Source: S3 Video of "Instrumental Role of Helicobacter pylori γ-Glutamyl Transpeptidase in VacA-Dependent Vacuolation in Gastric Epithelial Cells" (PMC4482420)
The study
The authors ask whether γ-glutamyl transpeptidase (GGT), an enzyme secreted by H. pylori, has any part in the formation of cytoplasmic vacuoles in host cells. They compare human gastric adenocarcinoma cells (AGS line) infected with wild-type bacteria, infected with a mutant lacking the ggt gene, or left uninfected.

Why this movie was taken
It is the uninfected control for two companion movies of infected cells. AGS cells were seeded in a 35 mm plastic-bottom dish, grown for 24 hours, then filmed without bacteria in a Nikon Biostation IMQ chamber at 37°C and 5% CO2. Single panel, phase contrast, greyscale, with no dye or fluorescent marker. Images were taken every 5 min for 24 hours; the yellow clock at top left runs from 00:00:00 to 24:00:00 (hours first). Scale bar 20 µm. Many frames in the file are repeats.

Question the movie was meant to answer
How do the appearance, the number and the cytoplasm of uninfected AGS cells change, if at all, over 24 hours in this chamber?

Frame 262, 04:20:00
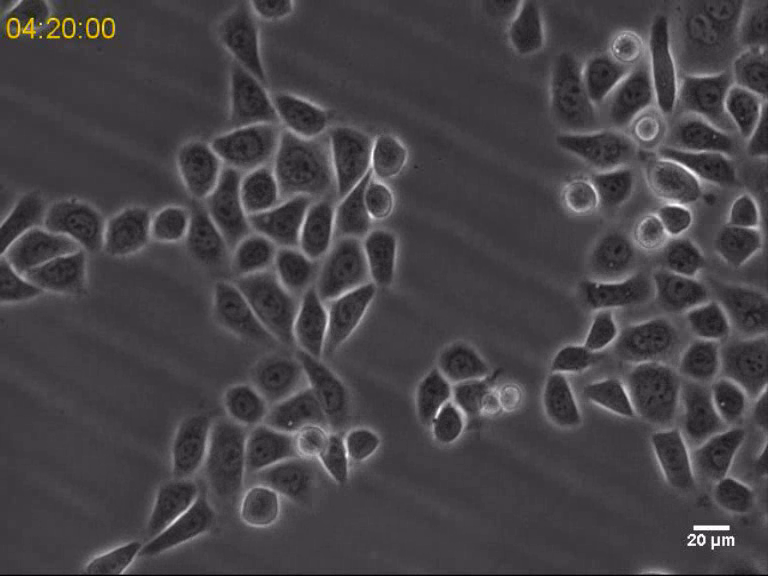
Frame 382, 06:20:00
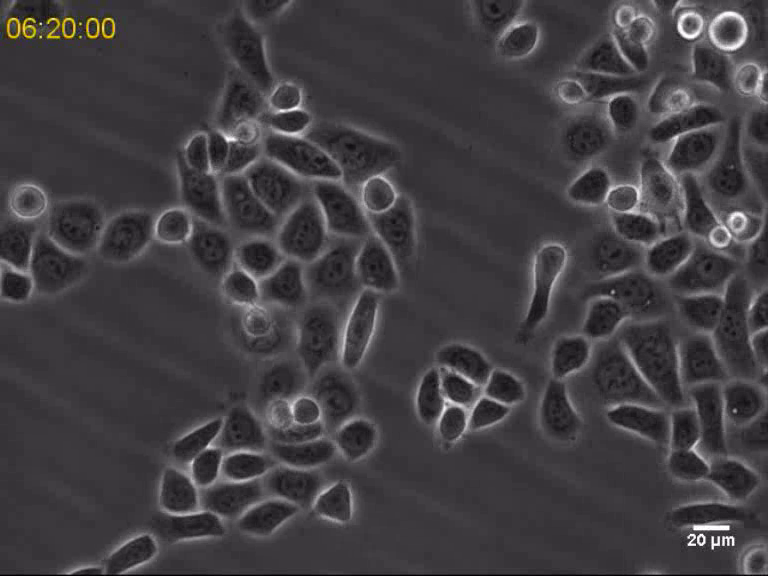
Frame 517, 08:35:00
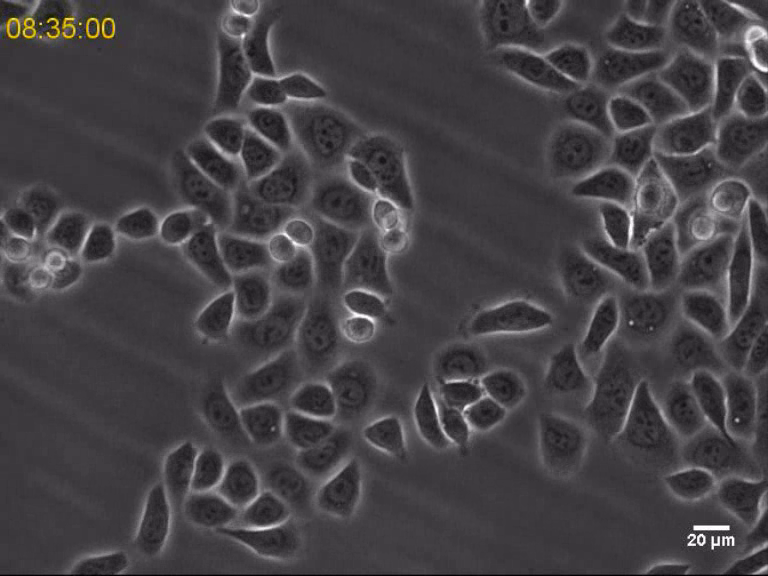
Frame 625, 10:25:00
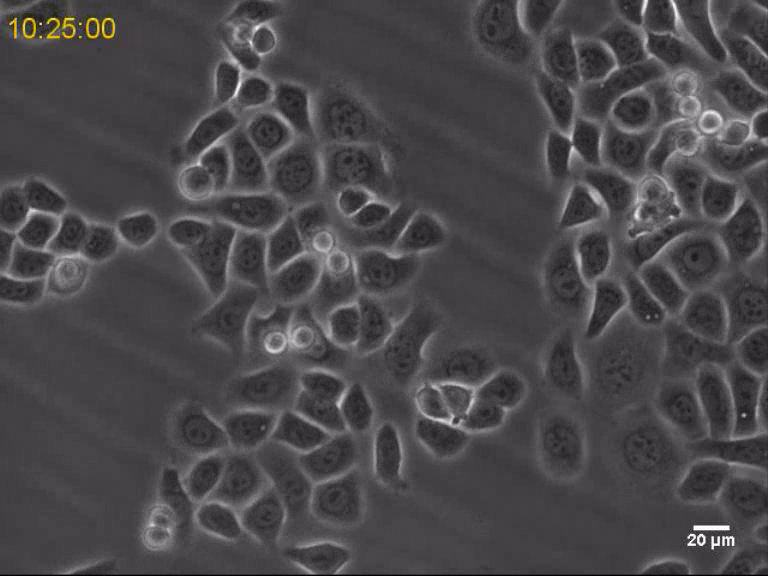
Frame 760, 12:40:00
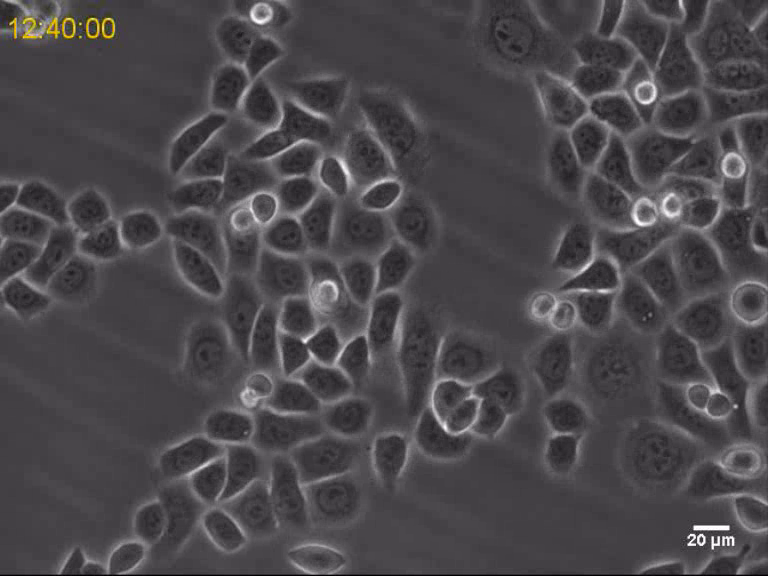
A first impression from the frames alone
Late re-spreading is switch-like: hours of waiting, then re-attachment within about 5 to 15 minutes. In the frames, several daughters stay as stable bright rings on flat cells for about 1.5 to 7 hours, then dim and become dark, angular cells within a few images: 02:10 to 02:15, 08:25 to 08:30, 10:25 to 10:35, 19:10 to 19:20 and 20:50 to 21:05. The wait varies greatly, while the transition is always short. Inference: the delay is not slow adhesion assembly. It is waiting for a trigger, probably the first contact with bare plastic, because at least two end up beside the flat cell that carried them and one first slides to its edge.

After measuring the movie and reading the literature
Perched round cells wait hours, then flatten quickly
In a dish of uninfected gastric cancer cells, 12 round cells perched on a neighbour (4 of them traced back to a division) waited from about one to eight hours and then flattened in 10 to 35 minutes; what set them off was not tested.

What starts the flattening was not tested: phase contrast gives no depth and no adhesion signal. What can be tested is timing, and there the first reader is largely right.

The movie was reduced to its 289 true 5-min images, with no jump above 1 px. Twelve bright rings perched on flat cells, chosen because they later flattened, were followed with hand-set anchors. A division was seen for 4 of 12; for the rest 'daughter' is assumed. Waits ran from about 75 min to about 8 h. Brightness then fell from 80% to 20% of its drop in 10-35 min, median 20; 5 of 12 fit the stated 5-15 min. Three prompt daughters took 5-25 min, and 9 of 12 waiting rings fall at or below 25 min. Spreading speed therefore does not explain waits of hours. The clearest ring, D, divided at 15:25, kept a flat trace, and lost its ring between 20:55 and 21:10.

'Stable' is too strong. E dims by 71% of its drop and recovers, C and #76 dip, three rings ramp down and others drift. The quoted 08:25 event looks like a prompt daughter.

The bare-plastic trigger is weakly supported. Seven of 12 rings flattened 19-56 µm from plastic that the mask could see, and on average 0.58 of the wait was spent as close or closer. Against this, 5 of 12 lay 9-12 µm away, E and #32 were at or near their closest approach, and D moved to the edge first. The mask also misses cracks between cells.

My reading is that flattening begins when a perched cell gains ground at a cell border. A seam closing from both ends appears in 4 of 6 enlarged events, and a carrier or neighbour rounds to divide shortly before in 2 of 12 (#32, #39). Yet carrier plus new cell covered 1.12-1.35 times the earlier outline in 4 of 4 hand-drawn cases, so new ground was usually gained too. Bull's-eye rings in B, C and F leave partial engulfment open.

One flattening was followed in the WT movie (at least 3 h, then flat within 20 min) and a less clear one in the Δggt movie; a second WT ring did not flatten in over 5 h. The paper does not mention this in its imaging text, Fig 1 or S2 Fig A and C. Return of daughters after dividing outside confinement is known in MDCK cells, and insertion at junctions in melanoma cells. This is a new case of a known kind, of modest interest.

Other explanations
1. First contact with bare plastic, including small cracks: about 20% as sole trigger. For: 5 of 12 at 9-12 µm; E and #32 near closest approach; footprints grew in 4 of 4. Against: 7 of 12 at 19-56 µm and no overall preference for closest approach. Cracks untested.
2. Partial cell-in-cell (entosis-like) and escape, for some rings: about 15%. For: bull's-eye in B, C, F, crescent-like carrier in E. Against: sharp bright halo in A, D, F. Needs z; not run.
3. Internal timer or slow adhesion: about 15%. For: ramp-down in #32, #39, #69 and drift in B, #54, #76. Against: waits spanning 1-8 h, and in A a sister that flattens at once.
4. Dying or floating cells: unlikely for these 12, which flatten; not assessed for rings that never flatten.
5. Focus, drift or repeated-frame artefact: rejected.

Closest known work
Nearest opened: PMC4696517 (passages). MDCK cells leave tight micropillars to divide and both daughters return; reintegration after mitosis is called a basic property of epithelial cells. Left as new: hours-long perching on a neighbour, in AGS cells, with fast flattening.
PMC4266671 (passages): added uveal melanoma cells insert into endothelium only at cell junctions, flatten and touch the substrate. Differs: other cells, not daughters.
PMC5505699 (keyword read uninformative; abstract): mitotic de-adhesion can lead to entosis; a rival for bull's-eye rings.
PMC7614879 (abstract only): Ras alters respreading after mitosis.
Older work on non-adhesive upper epithelial surfaces is from memory; a check did not find it.

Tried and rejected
Automatic linking gave 168 long tracks but many follow junctions, the clock or the scale bar, so no population statistics. Events were chosen because they end in flattening, which favours clear transitions and gives no release rate; rings that never flatten (seen in WT) were not counted. First detector call gave no output, rerun in checks. The plastic mask misses cracks. Footprints are hand-drawn, about ±20% (my estimate), four cases. No formal test relating wait to transition time was run.

